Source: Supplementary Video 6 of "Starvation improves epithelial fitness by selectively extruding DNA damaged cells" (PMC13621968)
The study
The authors starve cultured epithelial monolayers, mainly MDCKII dog kidney cells, of nutrients by replacing complete medium with HBSS. They film cells being extruded from the layer and test which signalling, autophagy and lysosomal pathways are involved.

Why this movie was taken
It is part of a comparison of lysosome movement in starved cells that are about to extrude and starved cells that stay in the monolayer; this one follows a monolayer cell. Live confocal imaging in HBSS. Magenta: LysoTracker Deep Red, a dye that fluoresces in acidic compartments. Green: CellMask, marking plasma membranes. The yellow outline is the region drawn by hand around the analysed cell. Coloured lines are TrackMate tracks of LysoTracker puncta, already overlaid in the first frame; the white circles are probably the puncta detected in each frame. One frame every 15 s; the printed clock (h:min:sec) runs from 0 to 30 min. Scale bar 10 µm.

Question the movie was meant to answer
How do LysoTracker puncta move inside the outlined cell over time, how far, and in which parts of the cell?

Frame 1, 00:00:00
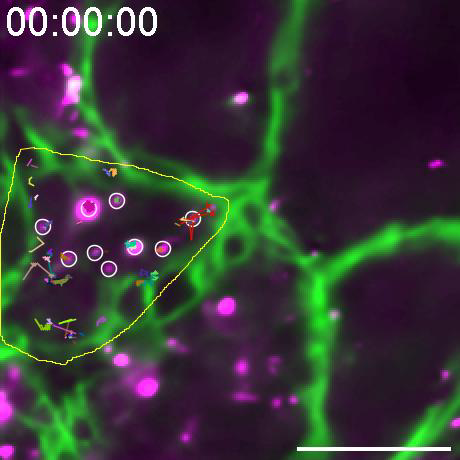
The outlined MDCKII cell is part of a sealed epithelial sheet, joined to its neighbours along membranes marked by CellMask. LysoTracker accumulates in acidic compartments, mainly lysosomes and late endosomes, including autolysosomes. In other cells these organelles move along microtubules, with kinesins generally carrying them outward and dynein bringing them back toward the microtubule-organising region, between spells of confined jiggling. Starvation typically lowers mTORC1 activity, promotes autophagy and often gathers lysosomes near the nucleus. The movie asks how far they travel in a starved cell that stays in the layer, as a comparison for cells about to extrude.

At the start the cell is still held between its neighbours, with no sign of being squeezed out. Nine circled puncta are scattered through its middle and upper cytoplasm rather than clustered in one place. One is much larger and brighter, perhaps an enlarged autolysosome or several organelles too close to resolve. Membrane-lined loops along the cell's lower-right border could be lateral folds or vacuoles. Neighbours differ in punctum number and size, though a single optical plane may exaggerate this. The preloaded tracks summarise later positions: most are compact and only a few extend 1–3 µm, suggesting mostly confined motion, which the coming frames must test.

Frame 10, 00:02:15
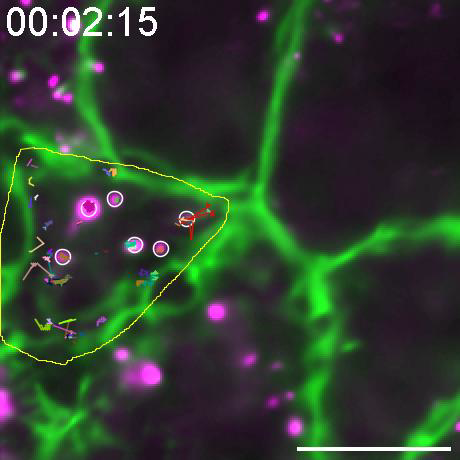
The outlined cell holds most of its acidic compartments nearly in place while one area near its pointed end shows longer movement. The large punctum and four smaller ones in the middle cytoplasm end within about 0.1–0.4 µm of where they began, which suggests tethering, crowding or balanced motor pulling. LysoTracker also extends faintly from the large punctum, which could be a tubule or an organelle passing below it.

Near the pointed end, a punctum appears about 1.3 µm closer to the border by 1:30, and one is back at the inner position by 2:15. The last step back, over 1 µm in 15 s, fits motor-driven transport. However, two puncta were detected there at 1:00, so they may have been swapped.

The three dim puncta no longer detected probably left focus or fell below threshold, since another vanished at 0:30 and returned by 0:45. The membrane loops beside the cell change shape, suggesting pliable lateral folds, but its junctions hold.

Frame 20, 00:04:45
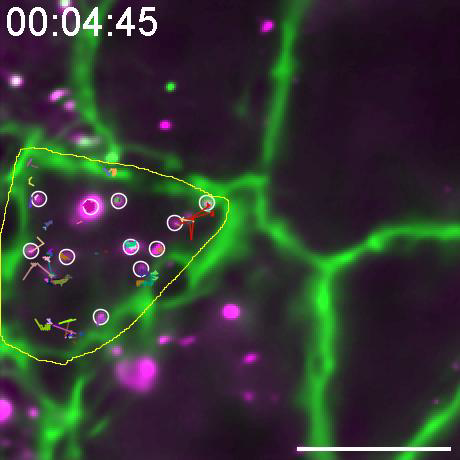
The outlined cell still holds most of its acidic compartments within small territories. The large punctum and four mid-cytoplasm puncta end only 0.1–0.3 µm from their 2:15 positions, and another near the left border, detected from 3:00, barely shifts. This favours tethering, crowding or balanced motor forces.

Two puncta coexist at the pointed end from 2:30 to 3:00, at 3:30 and again at 4:45, so the earlier 1 µm "return" was more likely a switch between organelles than a fast run. The inner one may then have moved about 1.2 µm inward between 3:30 and 4:45. Near the left border, a punctum apparently moves about 1 µm between 4:15 and 4:45, a better candidate for transport.

Detections rise from six to eleven, but this probably reflects focus and threshold rather than new lysosomes: a lower punctum found at 3:30 is missed, then found again in place. A neighbour's large punctum similarly blurs at 3:00 and sharpens again.

CellMask-lined folds keep remodelling beside the cell, which remains in the sheet.

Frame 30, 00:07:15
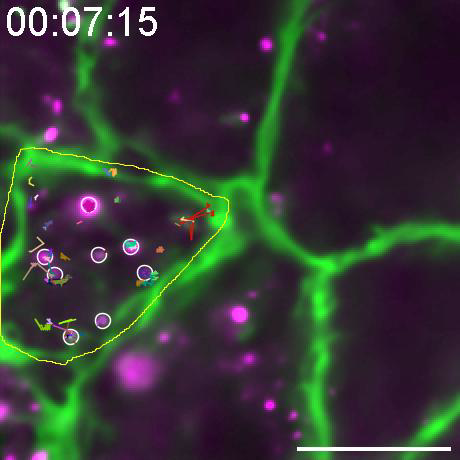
The outlined cell keeps its best-tracked acidic compartments in place. The large punctum and a mid-cytoplasm neighbour end within about 0.2 µm of their 4:45 positions, and two lower puncta shift only about 0.3–0.4 µm. After seven minutes, such persistence argues for tethering, crowding or balanced motors rather than brief pauses between long runs. It holds only for organelles that stay detectable, however: three other mid-cytoplasm puncta that had also held station drop out by 5:30, and where they went cannot be told.

Toward the left border, one punctum is detected from 5:15 and a second from 6:00, and both then hold station. They may have arrived by transport of 1–2 µm, but the puncta seen nearby at 4:45 cannot be matched to them securely. At the pointed end, puncta vanish after 5:00, reappear singly at 5:45 and as a pair at 6:45, then vanish again, so movement through the focal plane could explain much of the apparent travel there.

A dim spot beside the large punctum at 6:45 makes a neighbouring organelle more plausible than a stable tubule. The membrane loop on the lower-right border is no longer visible, perhaps flattened or out of plane, and the cell stays within the sheet.

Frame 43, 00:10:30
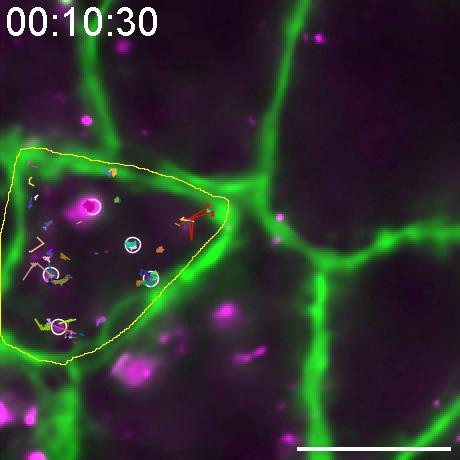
The outlined cell still keeps its most reliably followed acidic compartments in place: the large punctum, its mid-cytoplasm neighbour and one toward the left border end only 0.2–0.4 µm from their 7:15 positions. A second left-side punctum also stays put until 10:15. Ten minutes of this strengthens the case for tethering, crowding or balanced motors.

Near the lower border, a punctum is found from 8:30 over 1 µm from the one held there at 7:15. The earlier one is still detected at 8:30, so these are separate organelles rather than one that was transported. At the pointed end, an inner punctum is detected at 7:30 and from 8:00 to 8:45 with only small shifts, and a second lies near the membrane at 8:30, so no run is shown there.

A LysoTracker punctum lies separately beside the large one at 8:30, and a lobe brightens against the large one by 9:45–10:30. A docked or overlapping organelle is the likeliest reading, though tubulation or fusion cannot be excluded. The fall from eight detections to five need not mean organelle loss or deacidification, given how often puncta drop out and return. The membrane loops along the lower-right border reappear by 7:30 and later narrow, so they had not been lost for good. The cell remains joined to its neighbours.

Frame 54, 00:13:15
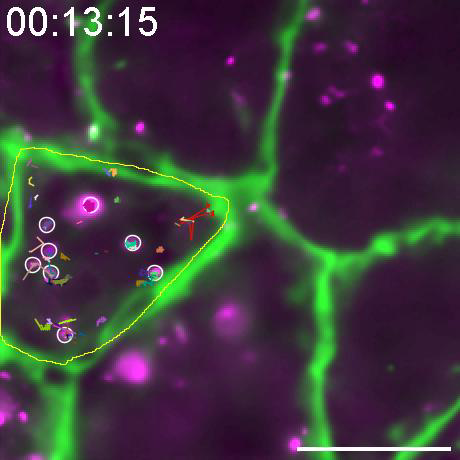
The outlined cell still keeps its acidic compartments within small territories. The large punctum and its mid-cytoplasm neighbour end under 0.2 µm from their 10:30 positions, while one beside the lower-right border drifts about 0.4–0.5 µm, too little to need directed transport.

Toward the left border, detection jumps by about 1 µm between 10:30 and 10:45, as a fast run would. However, puncta occupy both sites by 12:45, so two organelles are more likely; the newly found one then holds station to 13:15. The lobe against the large punctum persists but changes shape, and separate puncta are detected at its edge at 10:45, 12:00 and 12:45, which favours organelles clustered there over a completed fusion. The pointed end yields one inner punctum, at 11:45 and 12:15.

Detections rise from five to eight as puncta also appear in the upper-right neighbour, so a focus change is likelier than new acidification. The cell below shows LysoTracker-positive strands at 12:00 that change within 15 s, possibly tubules or chains of mobile lysosomes. In the upper neighbour, an elongated LysoTracker spot touches a faint CellMask-marked patch at 13:15, perhaps internalised membrane meeting a lysosome. Membranes ruffle near the pointed end, but the outlined cell stays in the sheet.

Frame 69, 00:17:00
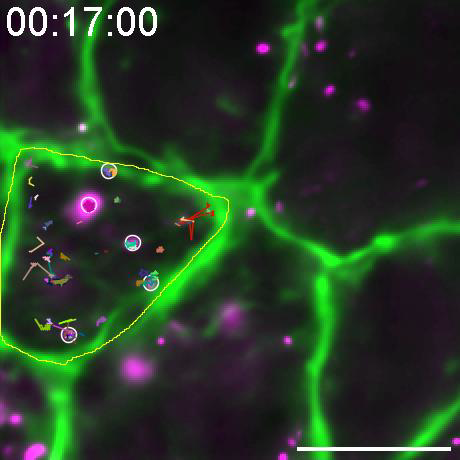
The outlined cell still keeps its central acidic compartments in place. The large punctum and its mid-cytoplasm neighbour end within about 0.1 µm of their 13:15 positions, again favouring tethering, crowding or balanced motors. The punctum beside the lower-right border holds until 16:15, then ends about 0.7 µm away, mostly between 16:30 and 16:45. This could be a short transport step or local membrane movement, if it is the same organelle.

Near the lower border, two puncta coexist at 13:30 and 14:30, about 1 µm apart, so switches of detection between them are not transport. The upper one may creep about 0.4 µm by 15:45.

The clustered left-side puncta drop out of detection by 14:45, whereas one higher on the left is held until 16:15. Loss of part of the group beside stable neighbours suggests defocus or threshold, although movement out of the plane cannot be excluded.

In the upper neighbour, the CellMask-marked patch carries a LysoTracker spot at 13:45 and recurs as a brief streak or patch through 17:00, consistent with internalised membrane among lysosomes. Along the outlined cell's lower-right border, a CellMask-lined strand becomes distinct from the main junction, probably a lateral fold or an overlapping neighbour. The cell remains in the sheet.

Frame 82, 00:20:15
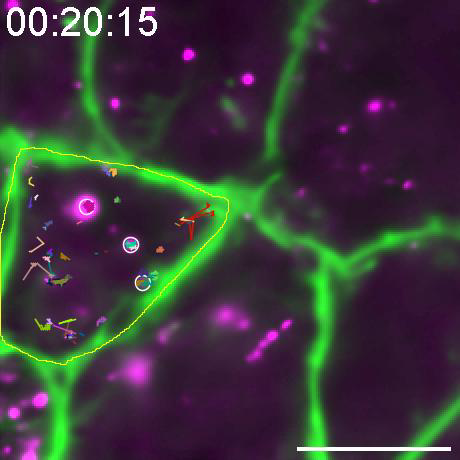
The outlined cell keeps its central acidic compartments confined. The large punctum and its mid-cytoplasm neighbour each end about 0.2 µm from their 17:00 positions, close to the limit of what can be resolved. The punctum beside the lower-right border moves about 0.5 µm, mostly between 17:30 and 18:00, then stays put. This second step turns by roughly 60–70° from the first rather than retracing it, leaving the organelle almost 1 µm from where it sat at 16:15. Short motor pulls or movement of the nearby membrane could do this; the frames do not separate them.

Puncta at the upper border, left side and lower border drop out but are redetected close to the same sites, as expected if anchored organelles hover near the focal or detection limit. The pointed end yields none.

In the cell below, LysoTracker puncta line up into a row about 3 µm long by 20:15, probably along a microtubule or as a beaded tubule. A large compartment there looks patchy and ring-like at 19:15, perhaps an enlarged autolysosome or a lysosome cluster. In the upper neighbour, the CellMask-marked patch is clearest as a rod-like body at 20:15, with LysoTracker spots beside it at 18:30. The outlined cell remains in the sheet.

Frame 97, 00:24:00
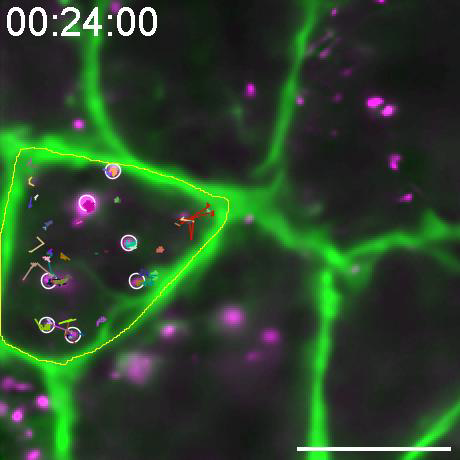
The outlined cell still confines its acidic compartments, but one probably makes a short round trip. The lower-left punctum shifts about 0.8 µm toward the left border between 21:00 and 21:30, then returns by 22:30. This fits brief opposing motor pulls on an otherwise anchored organelle, although an unseen swap remains possible. Two left-side puncta about 1 µm apart are found together repeatedly from 21:45 to 23:30, supporting separate organelles there, and LysoTracker at their site brightens. The large punctum and its mid-cytoplasm neighbour end 0.2–0.3 µm away, and the one beside the lower-right border about 0.4 µm. Detections peak at ten at 22:45, then fall to seven, mostly at known sites. The pointed end yields none.

In the cell below, the LysoTracker row splits into separate puncta by 20:45, joins again as a bent line at 21:30 and is two puncta at 22:15, which favours a chain of mobile organelles, though a tubule could break and rejoin. In the upper neighbour, the CellMask-marked body carries LysoTracker spots by 20:45 and clearly at 21:15 and 22:15, as if internalised membrane were docked with, or inside, acidic organelles. A thin CellMask strand reaches inward from the outlined cell's lower-right loop by 24:00, probably a lateral fold or neighbour's protrusion. The cell remains in the sheet.

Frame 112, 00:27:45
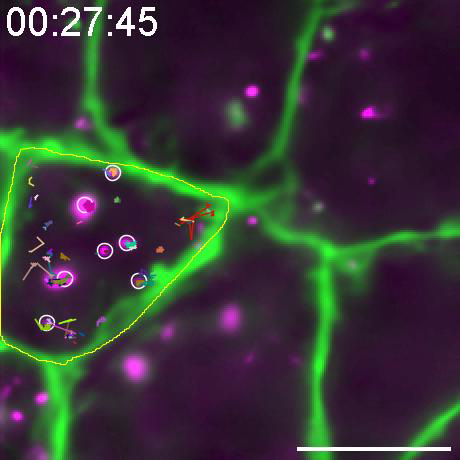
The outlined cell still holds most of its acidic compartments in place, while LysoTracker builds up on its left side and one organelle in the middle cytoplasm probably moves. The large punctum and those at the upper, lower-left and lower-right borders end within 0.2 µm of their 24:00 positions, as does the large punctum's mid-cytoplasm neighbour. The left-side pair, seen together from 24:15 to 25:15, becomes one broad bright area by 25:30. Clustering, focus or stronger acidification could do this, but the large punctum does not brighten with it, so a general gain in signal cannot. The 1 µm shifts of detection there are probably switches within the cluster.

Near the mid-cytoplasm neighbour, a faint LysoTracker smear at 26:30 is followed by a distinct punctum about 1.5 µm away at 26:45, a streak linking the two sites at 27:00, and the punctum again from 27:15. This fits a mobile organelle or a tubule extending between two compartments; the frames cannot distinguish them.

In the upper neighbour, the CellMask-marked body still carries LysoTracker spots (24:30, 26:30–27:15), and a bright punctum that had stood apart touches it at 27:00 and is separate by 27:45; no fusion is evident. The outlined cell's lower-right border thickens toward its pointed end, probably through lateral folding or tilting, but the cell stays in the sheet.

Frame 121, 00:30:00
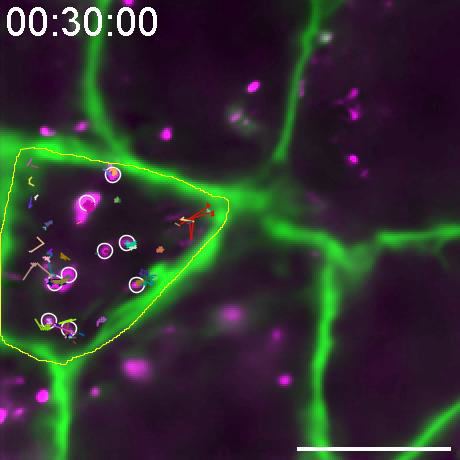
The outlined cell ends the half hour with its reliably followed acidic compartments still confined and its place in the sheet intact. The large punctum and those at the upper, lower-left and lower-right borders end within about 0.3 µm of their 27:45 positions. The mid-cytoplasm punctum that appeared in the previous minutes holds its site, so if it was transported it has stopped; an organelle newly in focus also fits.

Two left-side and two lower puncta, each pair about 1 µm or more apart, coexist, supporting the view that several apparent jumps were switches between neighbours. The left-side pair stays bright. The pointed end gives one detection, at 28:00, so long-range travel there remains unproven. The large punctum keeps its lobe, detected separately at 29:15, which fits an organelle held against it rather than a brief passing contact, though a tubule is possible.

In the upper neighbour, the CellMask-marked body continues to carry LysoTracker spots to 30:00, while the bright punctum stands apart. Such lasting overlap suits internalised membrane within or docked to acidic organelles, but one plane cannot separate docking from fusion or acidification.

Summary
Starved MDCKII cells in HBSS digest internal and internalised material in acidic lysosomes, late endosomes and autolysosomes, which LysoTracker fills. In other cells, kinesin and dynein move these organelles along microtubules, while tethers, crowding or opposing motors confine them; in starved HeLa cells, membrane contacts are proposed to hold lysosomes near the nucleus (PMC4893818). Here confinement dominates among puncta that stay detectable. The large punctum ends about 0.3 µm from its starting point after 30 min, and its mid-cytoplasm neighbour about 0.6 µm. The punctum beside the lower-right border, followed from 7:15, wanders over roughly 1.3 µm in short steps whose direction changes. Mobility is occasional: a lower-left punctum probably makes a 0.8 µm round trip (21:00–22:30), and a mid-cytoplasm punctum appears at 26:45 with a streak at 27:00. LysoTracker on the left side roughly doubles between about 20:00 and 25:30. Nine puncta are detected at both ends of the movie, but more lie in the lower cell at the end. This could reflect a focus change as easily as redistribution. CellMask-lined folds open and flatten along the lower-right border, while the cell stays in the sheet throughout.

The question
The movie answers this partly. Reliably followed puncta in the middle cytoplasm jiggle within about 0.1–0.6 µm over minutes, and those near the lower-right and lower-left borders make steps of about 0.5–0.8 µm (16:30–18:00, 21:00–22:30). Comparing 0:00, 7:15, 13:15, 24:00 and 30:00 shows this confinement best. Detected puncta lie mostly in the cell's interior, at a median of about 3 µm from the drawn outline, and do not move toward it over the half hour. In the companion movie of a cell about to extrude, the median is about 1.8 µm; with one cell each, this is suggestive only. No run longer than 1 µm is secure. The long tracks at the pointed end, and several 1 µm jumps on the left and below, probably join different organelles, since pairs coexist at 2:30–3:30, 8:30, 12:45, 14:30 and 21:45–23:30. One optical plane, 15 s sampling and missed detections hide fast or vertical movement. The last matters because most microtubules in polarised epithelia run apico-basally (PMC10184829), so much motor transport could be out of plane.

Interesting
1. The upper neighbour's CellMask-marked body is visible from about 13:15, carries LysoTracker spots repeatedly from then (clearly at 13:45, 21:15, 22:15 and 26:30–30:00), and is touched by a bright punctum at 27:00. It could be internalised membrane being delivered for degradation and nutrient recovery. Confidence is low to moderate. Pulse-labelled CellMask with LAMP1 imaged in z-stacks, plus blockers of endocytosis or lysosome fusion, would test this.

2. Folds beside the outlined cell are open at 0:00, hidden at 7:15, and joined by an inward strand at 24:00, while CellMask along this border brightens overall. They could be lateral membrane reserve or neighbour protrusions. Remodelling or slow focus change is likely; its cause is uncertain. Mosaic membrane labels and fast z-stacks, in fed and starved sheets, would separate these.

3. The cell below keeps large acidic compartments near fixed sites, one patchy at 19:15 and another partly overlapping CellMask at 24:00, and forms a punctum row that assembles by 20:15, splits by 20:45 and rejoins at 21:30. These could be autolysosomes and lysosome reformation or transport. Confidence is low. LC3, LAMP1 and tubulin imaging, with nocodazole, would test this.

